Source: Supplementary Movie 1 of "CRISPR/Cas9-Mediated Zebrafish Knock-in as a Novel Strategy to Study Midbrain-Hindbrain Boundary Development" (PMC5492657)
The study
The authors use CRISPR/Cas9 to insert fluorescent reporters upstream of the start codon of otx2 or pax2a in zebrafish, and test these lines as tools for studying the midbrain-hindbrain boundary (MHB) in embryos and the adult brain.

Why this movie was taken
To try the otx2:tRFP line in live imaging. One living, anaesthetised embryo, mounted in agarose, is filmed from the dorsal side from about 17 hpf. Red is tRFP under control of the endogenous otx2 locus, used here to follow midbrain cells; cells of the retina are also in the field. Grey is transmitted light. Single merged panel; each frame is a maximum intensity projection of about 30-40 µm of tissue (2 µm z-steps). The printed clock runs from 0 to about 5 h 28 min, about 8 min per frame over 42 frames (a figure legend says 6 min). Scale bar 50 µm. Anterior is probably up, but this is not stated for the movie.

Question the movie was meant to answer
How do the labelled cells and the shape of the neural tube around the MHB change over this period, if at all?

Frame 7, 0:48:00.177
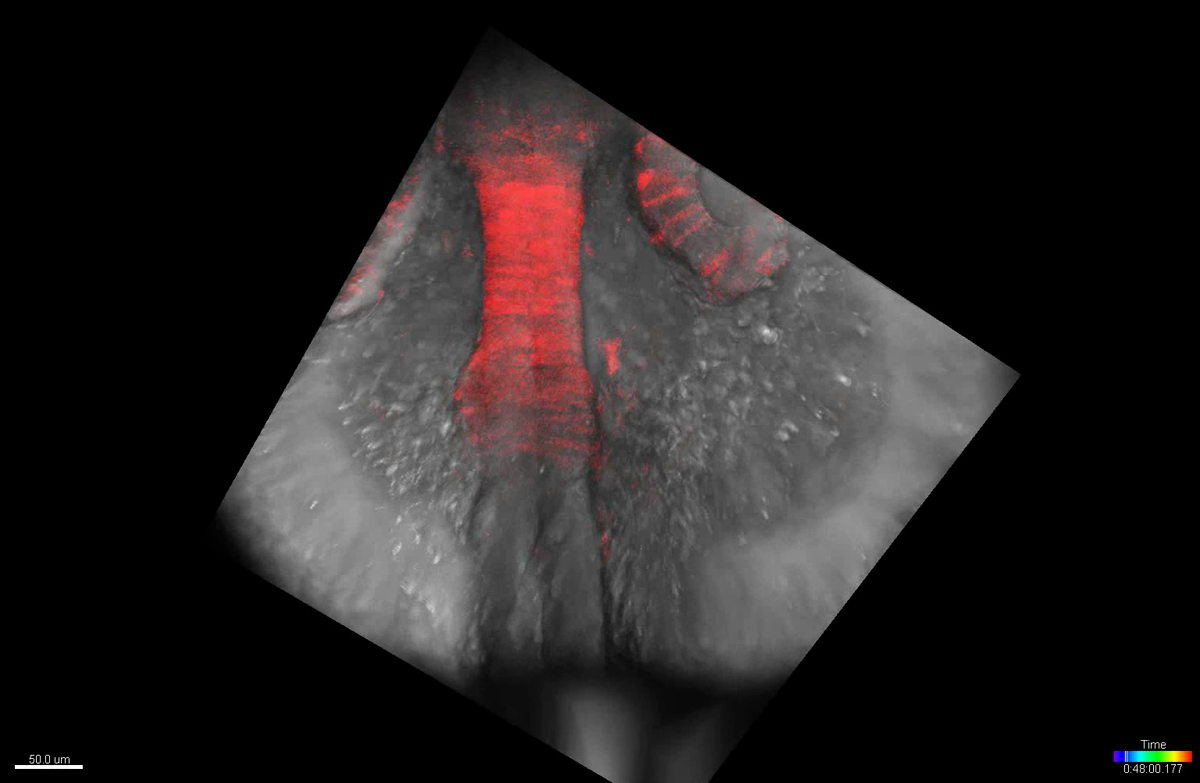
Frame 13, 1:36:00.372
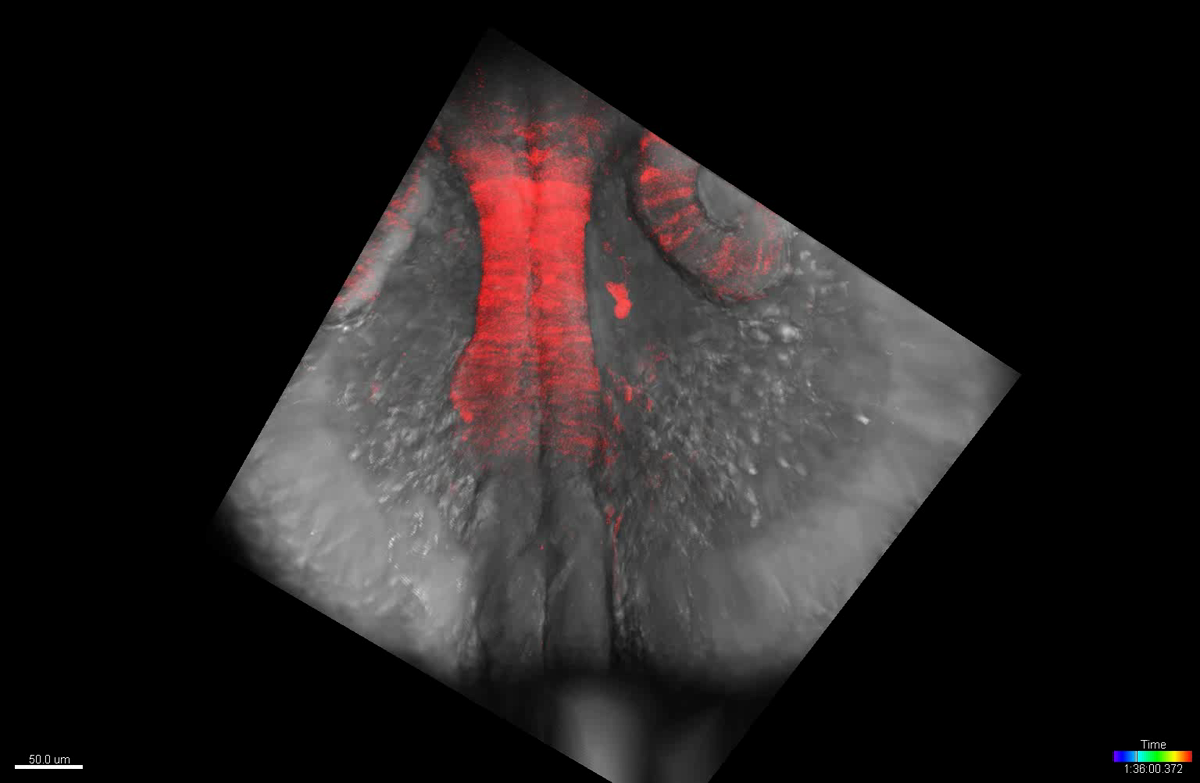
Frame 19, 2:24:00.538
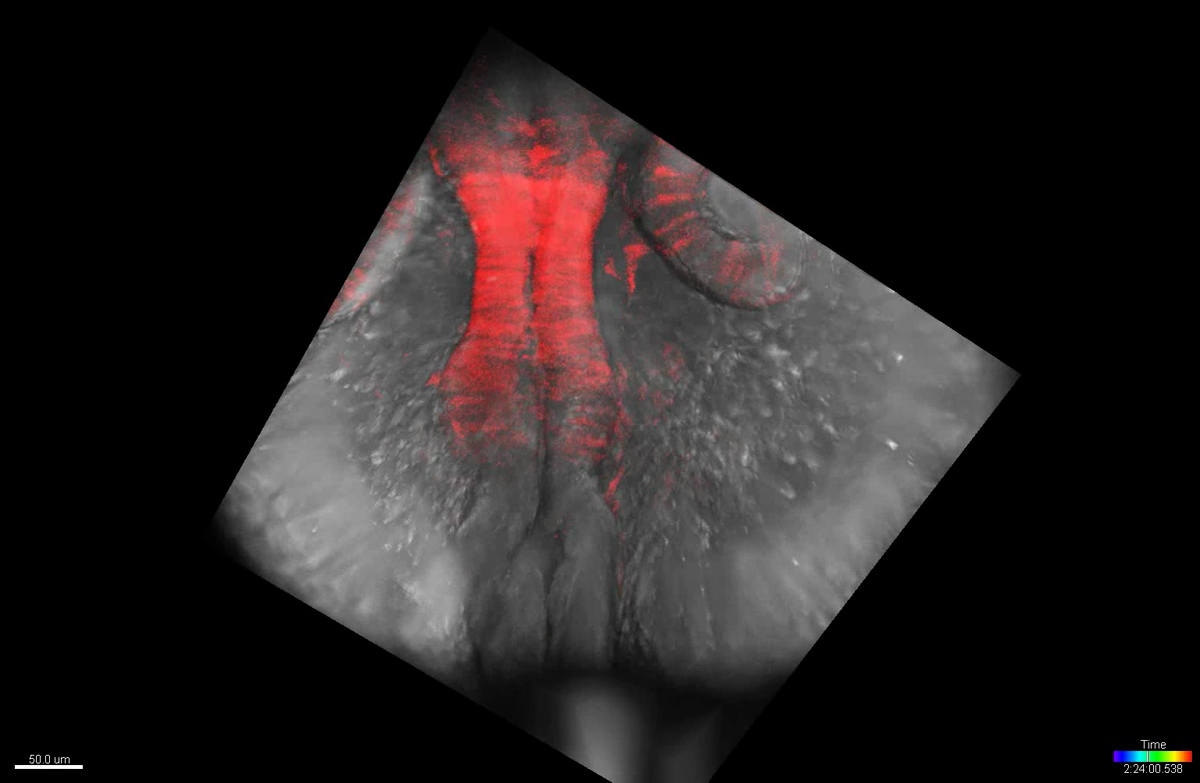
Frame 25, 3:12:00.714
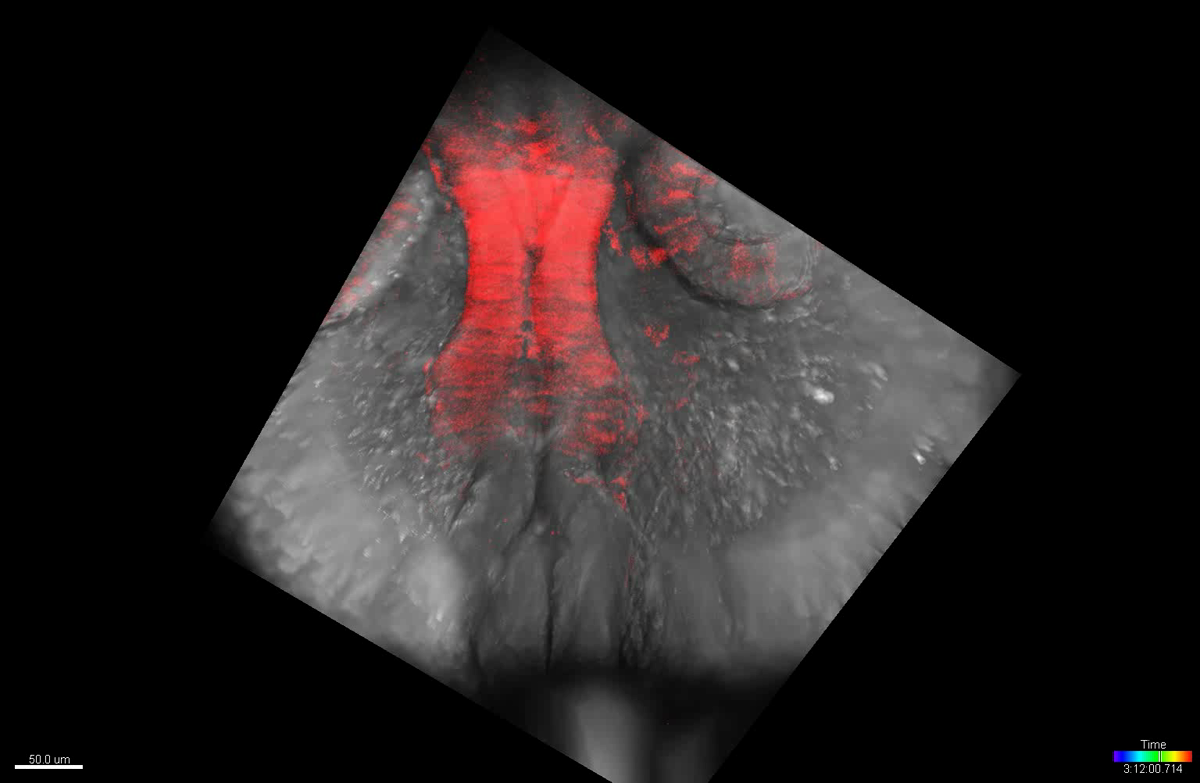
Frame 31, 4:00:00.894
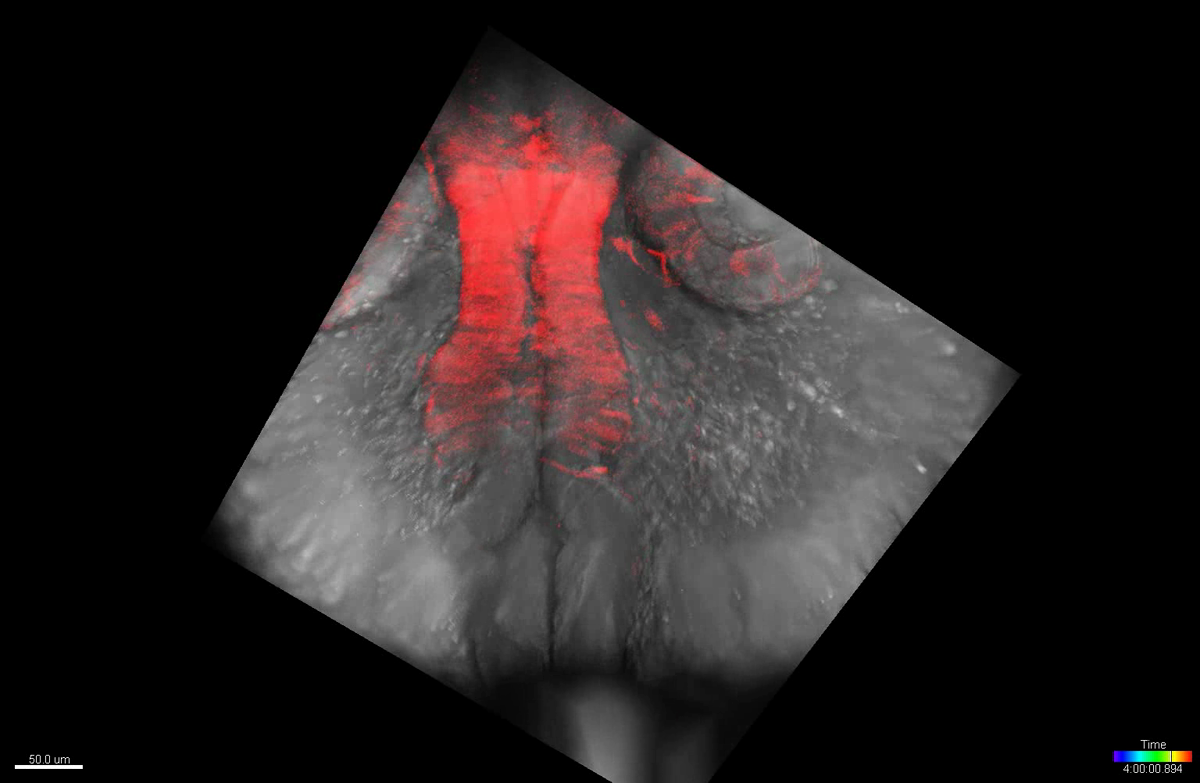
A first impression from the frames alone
TRFP-positive cells approach from the hindbrain side and move inward along the forming MHB cleft. Frames: a small labelled body lies beside the otherwise unlabelled hindbrain, well behind the reporter limit (about frames 6-13). Labelled pieces then appear progressively farther forward (frames 15-23), break into elongated bits at the notch (24-27), and form a thin transverse line reaching almost to the midline (29-31). The line later thickens into a bar and wedge (36-42). A clear counterpart is not seen in the opposite notch. Knowledge: hindbrain neuroepithelium is not expected to express otx2, so these cells either carry inherited tRFP or express it independently. Inference: the new fold may act as a corridor or trap for midbrain-derived crest, meningeal precursors or vessel-associated cells. The notes call this crest or mesenchyme, but do not stress the caudal starting position or that it is one-sided. Alternatives are an edge neuroepithelial cell reoriented by folding, or a depth change.

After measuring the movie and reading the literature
Labelled cells slip into the midbrain-hindbrain crease
In one zebrafish embryo, red-labelled material that lay beside the brain gathers at the mouth of the forming midbrain-hindbrain crease and stretches inward almost to the midline on one side, with a much fainter, smaller inward shift on the other.

The tests that would settle this cannot be run here. There is no z-stack, basal lamina label, crest marker or second embryo, so what the cells are, and whether they lie outside the brain wall, stays open. What follows concerns one embryo.

Red label lies in the loose tissue beside the right hindbrain, behind the reporter limit, clearly by frames 6-13. It is real signal, since the hindbrain interior is almost free of red. That part of the first reading holds.

The route does not hold as written. The caudal pair edges forward and fades at frames 15-16. A second patch from the midbrain edge then meets it, and the strong notch blob appears where they meet. One arm stays lateral and fades, and a caudal remnant stays behind. No single cell can be followed from hindbrain flank to midline.

The inward step is the firm finding. From frame 20 a process extends 43 um in 88 min, with 9-10 of 11 steps inward at four thresholds. Its main part follows by 25 um over frames 29-42. I first estimated a larger bulk shift, 43 um relative to tissue; that was inflated by the fading lateral arm and is withdrawn. Nearby tissue moved at most 6 um inward, and 4 of 6 patches moved outward. Forward motion, by contrast, is mostly carriage by the tissue. Clear label lies 11-25 um behind the dark cleft in 5 of 7 measurable frames.

Strict one-sidedness is not supported. A faint left spot stands out in 17 of 20 frames, but it moves only 8 um medially, with a jump, and forms no bar. It may be a counterpart; the difference in strength is unexplained.

I favour crest or mesenchyme that inherited the reporter and crawled into the crease, at about 60%. A process that extends before the bulk follows suits a migrating cell (inference). A boundary wall cell remains the chief rival: these become wedge-shaped as the fold sharpens, the caudal midbrain wall is itself labelled at 24 hpf, and no clear separate bar is seen in 5 other embryos in the figures.

The source names delaminating crest and shows the bar and wedge in Figure 6 without comment. Crest-derived mesenchyme in a brain fold is known from mouse forebrain. What is left as new is the measured entry into this crease, in one embryo, mechanism untested.

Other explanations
1. Boundary or caudal midbrain wall cell reoriented by folding or brightening (about 25%). For: the caudal midbrain wall is labelled near the crease at 24 hpf; boundary cells become wedge-shaped; the final wedge spans notch to near the midline. Against: label is continuous from a body lateral to the tube over f17-31, and the process extends 43 um inward. Not excluded.

2. Depth change, a cell passing over the roof into the imaged slab (about 10%). For: the process appears as separate pieces at f26-28. Against: tip progress is near-monotonic at four thresholds.

3. Vessel-associated cells or macrophages (about 5%). For: head angioblasts send dorsal branches to the midline to form another vein. Against: otx2 expression is not expected in them (knowledge). Not tested.

4. Tissue drift alone: rejected for inward extension (six patches, dx -6 to +9 um against 43 um); sufficient for most forward motion after f25.

5. Strict one-sidedness: not supported, since a faint left spot is present in 17 of 20 frames. A strong difference between sides remains; tilt, depth or mosaic labelling as its cause is untested.

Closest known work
Nearest: PMC5492657 (source, opened in passages): same embryo, crest delamination named and the bar shown in Figure 6. Left as new: the measured inward extension into the crease, the merging of two patches, and the faint left spot.
PMC6262868 (opened in passages): zebrafish MHB wall cells constrict basally and become wedge-shaped, laminin-dependent. Same fold; wall cells, not entering cells. Supports rival 1.
PMC5541008 (opened in passages): review; wnt1-lineage neuroepithelium is compressed to a narrow ring as the fold sharpens. Same narrowing; within the wall.
PMC3916303 (opened in passages): mouse crest-derived mesenchyme gathers at and drives a dorsal forebrain fold. Same kind; different species, fold and time scale.
PMC5405983 (opened in passages): zebrafish head angioblast branches meet at the midline. Similar route; different cell type and vein.
PMC3601810 (opened; nothing on this fold in the passages found).
PMC2780020: tried, not in the open collection.
Ten title-and-abstract searches found no report of crest entering the MHB cleft; full texts and closed papers were not searched.

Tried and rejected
Noise or ectopic hindbrain expression: red inside the hindbrain near zero. Spliced frames: none seen. Drift as the cause of inward extension: six patches. Threshold effect: four thresholds agree on the direction. One cell tracked from flank to wedge: track breaks. Strict one-sidedness: left spot in 17 of 20 frames. My own 43 um bulk shift: withdrawn for 25 um. Wide left-right comparison of extra-tube red: not used, as the late left window may take in other label.

